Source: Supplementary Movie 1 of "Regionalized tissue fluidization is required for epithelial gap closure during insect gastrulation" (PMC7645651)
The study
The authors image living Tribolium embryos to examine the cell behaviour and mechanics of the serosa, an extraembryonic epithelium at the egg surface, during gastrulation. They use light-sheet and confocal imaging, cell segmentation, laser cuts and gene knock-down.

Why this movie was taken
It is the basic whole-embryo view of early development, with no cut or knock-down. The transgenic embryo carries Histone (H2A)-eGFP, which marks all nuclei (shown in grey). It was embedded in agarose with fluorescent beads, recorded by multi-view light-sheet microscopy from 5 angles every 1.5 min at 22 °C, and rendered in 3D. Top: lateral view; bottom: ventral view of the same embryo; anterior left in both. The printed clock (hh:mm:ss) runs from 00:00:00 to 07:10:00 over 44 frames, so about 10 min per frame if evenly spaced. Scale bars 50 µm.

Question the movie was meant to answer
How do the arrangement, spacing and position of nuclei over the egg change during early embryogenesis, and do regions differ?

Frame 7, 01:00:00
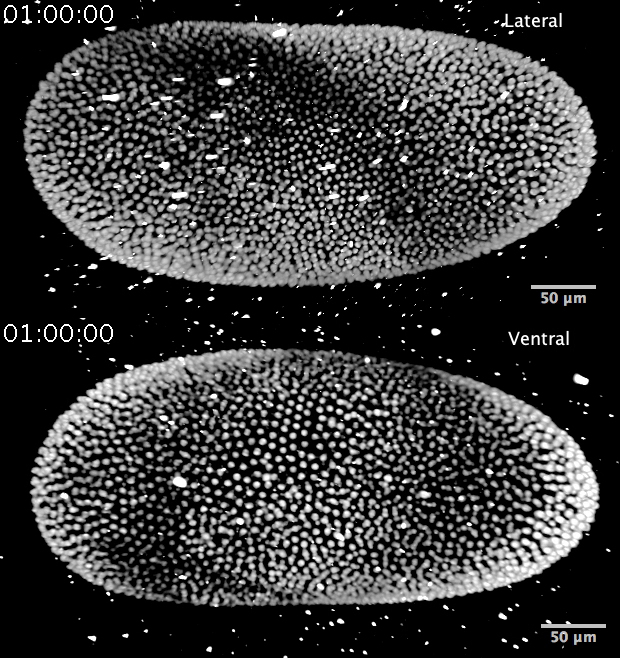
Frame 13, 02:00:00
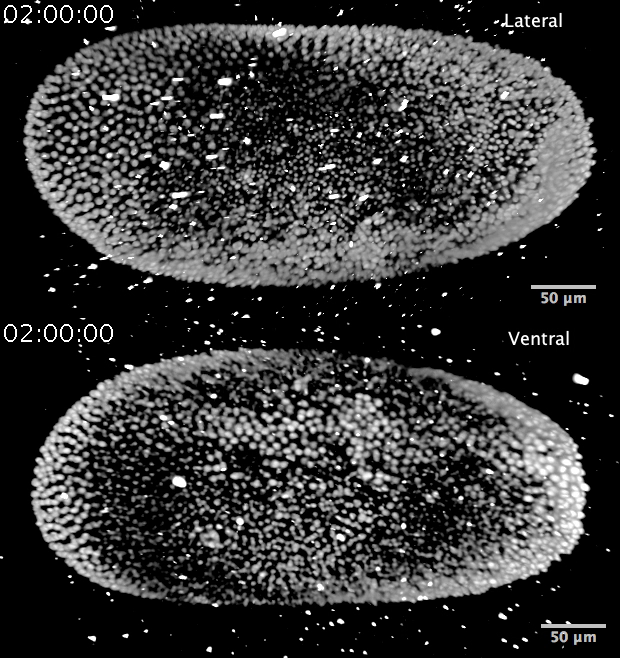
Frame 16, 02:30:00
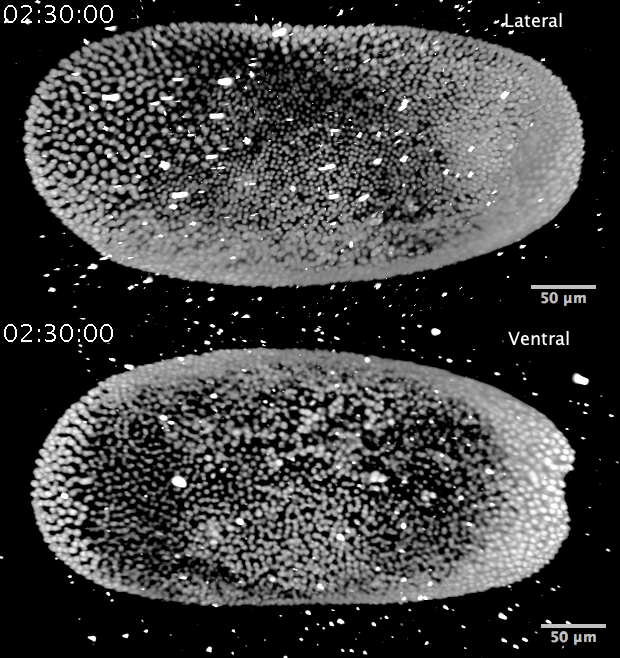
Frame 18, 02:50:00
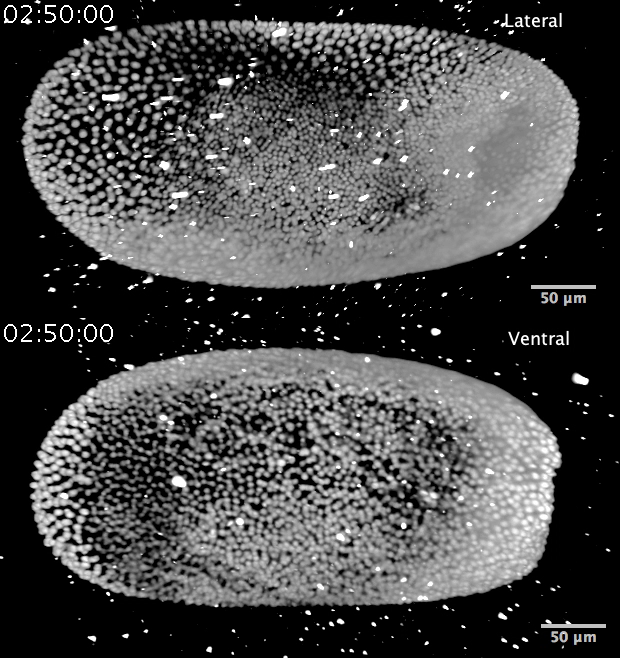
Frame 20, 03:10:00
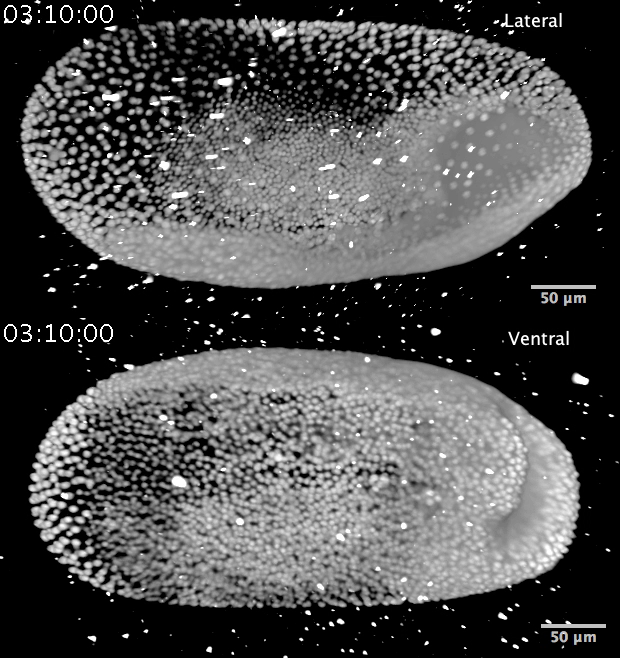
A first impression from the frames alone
Posterior flattening starts before division, pauses or reverses around the mitotic wave, then resumes. Seen: the lateral outline blunts from 01:10, rounds out again by about 02:00, then flattens until 02:50. Small post-division nuclei spread over the posterior and middle in the same interval. The ventral outline does not show the re-rounding clearly. Known: in other epithelia, mitotic rounding can interrupt apical constriction. Inference: an early contraction may relax while cells divide and restart afterwards, so the cell cycle may gate the primitive pit.

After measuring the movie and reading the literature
Beetle egg's rear end flattens, rebounds, flattens again
In the side view of one flour-beetle embryo the tail end flattens, bulges back by about 8 µm while nearby cells divide, then flattens again, but the belly-side view of the same embryo shows one continuous retreat, so a pause caused by cell division is not established.

The tests that would decide the cause could not be run: there is no section through the pole, no membrane or yolk marker in this embryo, no second wild-type embryo in this view, and no division block.

At the start of Tribolium gastrulation the blastoderm leaves the posterior pole and folds into the primitive pit. The first reader saw the lateral outline flatten, round out around a mitotic wave and flatten again, and proposed that division interrupts contraction.

The lateral event is real, in 1 of 1 embryo and 1 of its 2 views. The tip retreats from 598 to 584 px by 01:40, returns to 595 by 02:00 and retreats to 579 by 02:50: about 10 µm in, 8.5 out, 13 in. Beads do not move, and the median outline follows the tip. Nuclear counts near the pole rise between 01:30 and 02:10, so flattening precedes division and the rebound falls within it.

The ventral view speaks against a general pause. Its tip retreats at every step from 599 to 561 px, faster once posterior nuclei are dividing. The panels share the long axis and agree at rest, yet differ by up to 18 px during flattening. I infer that each shows mainly its near side. My preferred reading is a dent that shifts ventrally, with displaced tissue or yolk and apical nuclear movement contributing. This is inference.

One measurement goes against that reading. In Movie 9, one zen1 knock-down embryo with labelled actin, dorsal and ventral bands alike slow at about 65-80 min, more like a general pause. Yet cell counts there level off by about 50 min, and the ventral band retreats throughout the rise. A stall near division therefore recurs, later in phase. In Movie 3, one embryo at 13.5-min sampling, the posterior edge deepens without reversal. So 1 of 2 testable movies gives partial support.

The source figure shows this embryo at 00:00 and 02:35 and passages read do not mention the interval. The nearest paper, on Fog signalling, describes mitosis, pulsed constriction and pit formation together and says their relative timing varies strongly between embryos. A dataset paper reports a partial reversal of posterior retraction at a later stage. I did not find this earlier rebound in what I read.

Verdict: a measured rebound in one view of one embryo, within a known and variable process. In this embryo division does not halt the ventral part of the movement; local mitotic relaxation on the other side remains possible and untested. Full-volume sections from the raw 1.5-min data would show whether the cap rebounds or merely tilts.

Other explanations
1. Local mitotic relaxation / cell-cycle gating (about 20%). For: the rebound coincides with the local rise in nuclei. In Movie 9 (89 px = 50 µm) the centre goes 1061 (0 min) -> 1027.5 (40) -> 1026 (55) -> 1037 (65, partly a protruding flap) -> 1026 (90); ventral band 1046.5 -> 1002.5 (55) -> 1017 (70) -> 1002.5 (90) -> 880 (150); most ventral band flat at 979.5-983 over 65-80 min; dorsal band flat at 995.5-996 over 70-80. Against: in Movie 1 the ventral half speeds up through the division; in Movie 9 cell counts rise at 30-50 min (154 -> 210, then about 201-215) while the ventral band keeps retreating (1028.5 -> 1010), and the general stall comes 10-30 min after the plateau; relative timing is reported to vary between embryos.
2. Nuclei move to the apical surface for division, so the nuclear outline and not the tissue re-rounds (about 20%). For: only nuclei are labelled; ragged edge with spike-like nuclei at f11-f13; the rebound is about one nuclear diameter. Against: not seen in the ventral outline; the actin-labelled Movie 9 also stalls.
3. Drift, segmentation or rendering artefact as the whole cause (about 10%). Against: beads still, visible by eye. For: which part of the embryo each panel displays is unknown.

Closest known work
Nearest: PMC6794076 (Fog signalling in Tribolium, eLife 2019; opened, passages). Germ-rudiment cells undergo mitosis and condense while a posterior patch constricts apically, in pulses, to form the primitive pit; relative timing of posterior folding, division and condensation differs between embryos and gives high variability of the fold. Same process and pairing with mitosis. What is left as new: a measured early rebound in one view of one embryo.
PMC13569860 (SLICE-2 Tribolium datasets; opened, passages): the blastoderm retracts from the posterior pole and this partially reverses later, at the horseshoe amniotic-fold stage. Same kind of reversal, later stage (perhaps f18-f20 here, 579 -> 591.6 px), not tied to mitosis.
PMC6047830 (Benton 2018; opened, passages): condensation and cell shape; no rebound found.
PMC8896829 (Drosophila mesoderm; abstract only): early folding relaxes if actomyosin is inhibited. PMC10570144 (neuroepithelium; abstract only): mitotic cells can constrict rather than dilate.

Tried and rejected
Stage drift (none). Outline driven only by protruding nuclei (median and 25th percentile also rebound). Whole-egg change (anterior only about 2 px; one sector corrupted by mask failure). First Movie 9 mask was contaminated by the faint pole halo, replaced by row-wise edges at three thresholds. A local division count at the Movie 9 edge returned no output and is not used, so division timing there rests on a larger posterior box. Movie 6 edge intensity cannot separate depth from myosin level. Movie 10 has a corrupted-looking frame 11 and was only viewed.

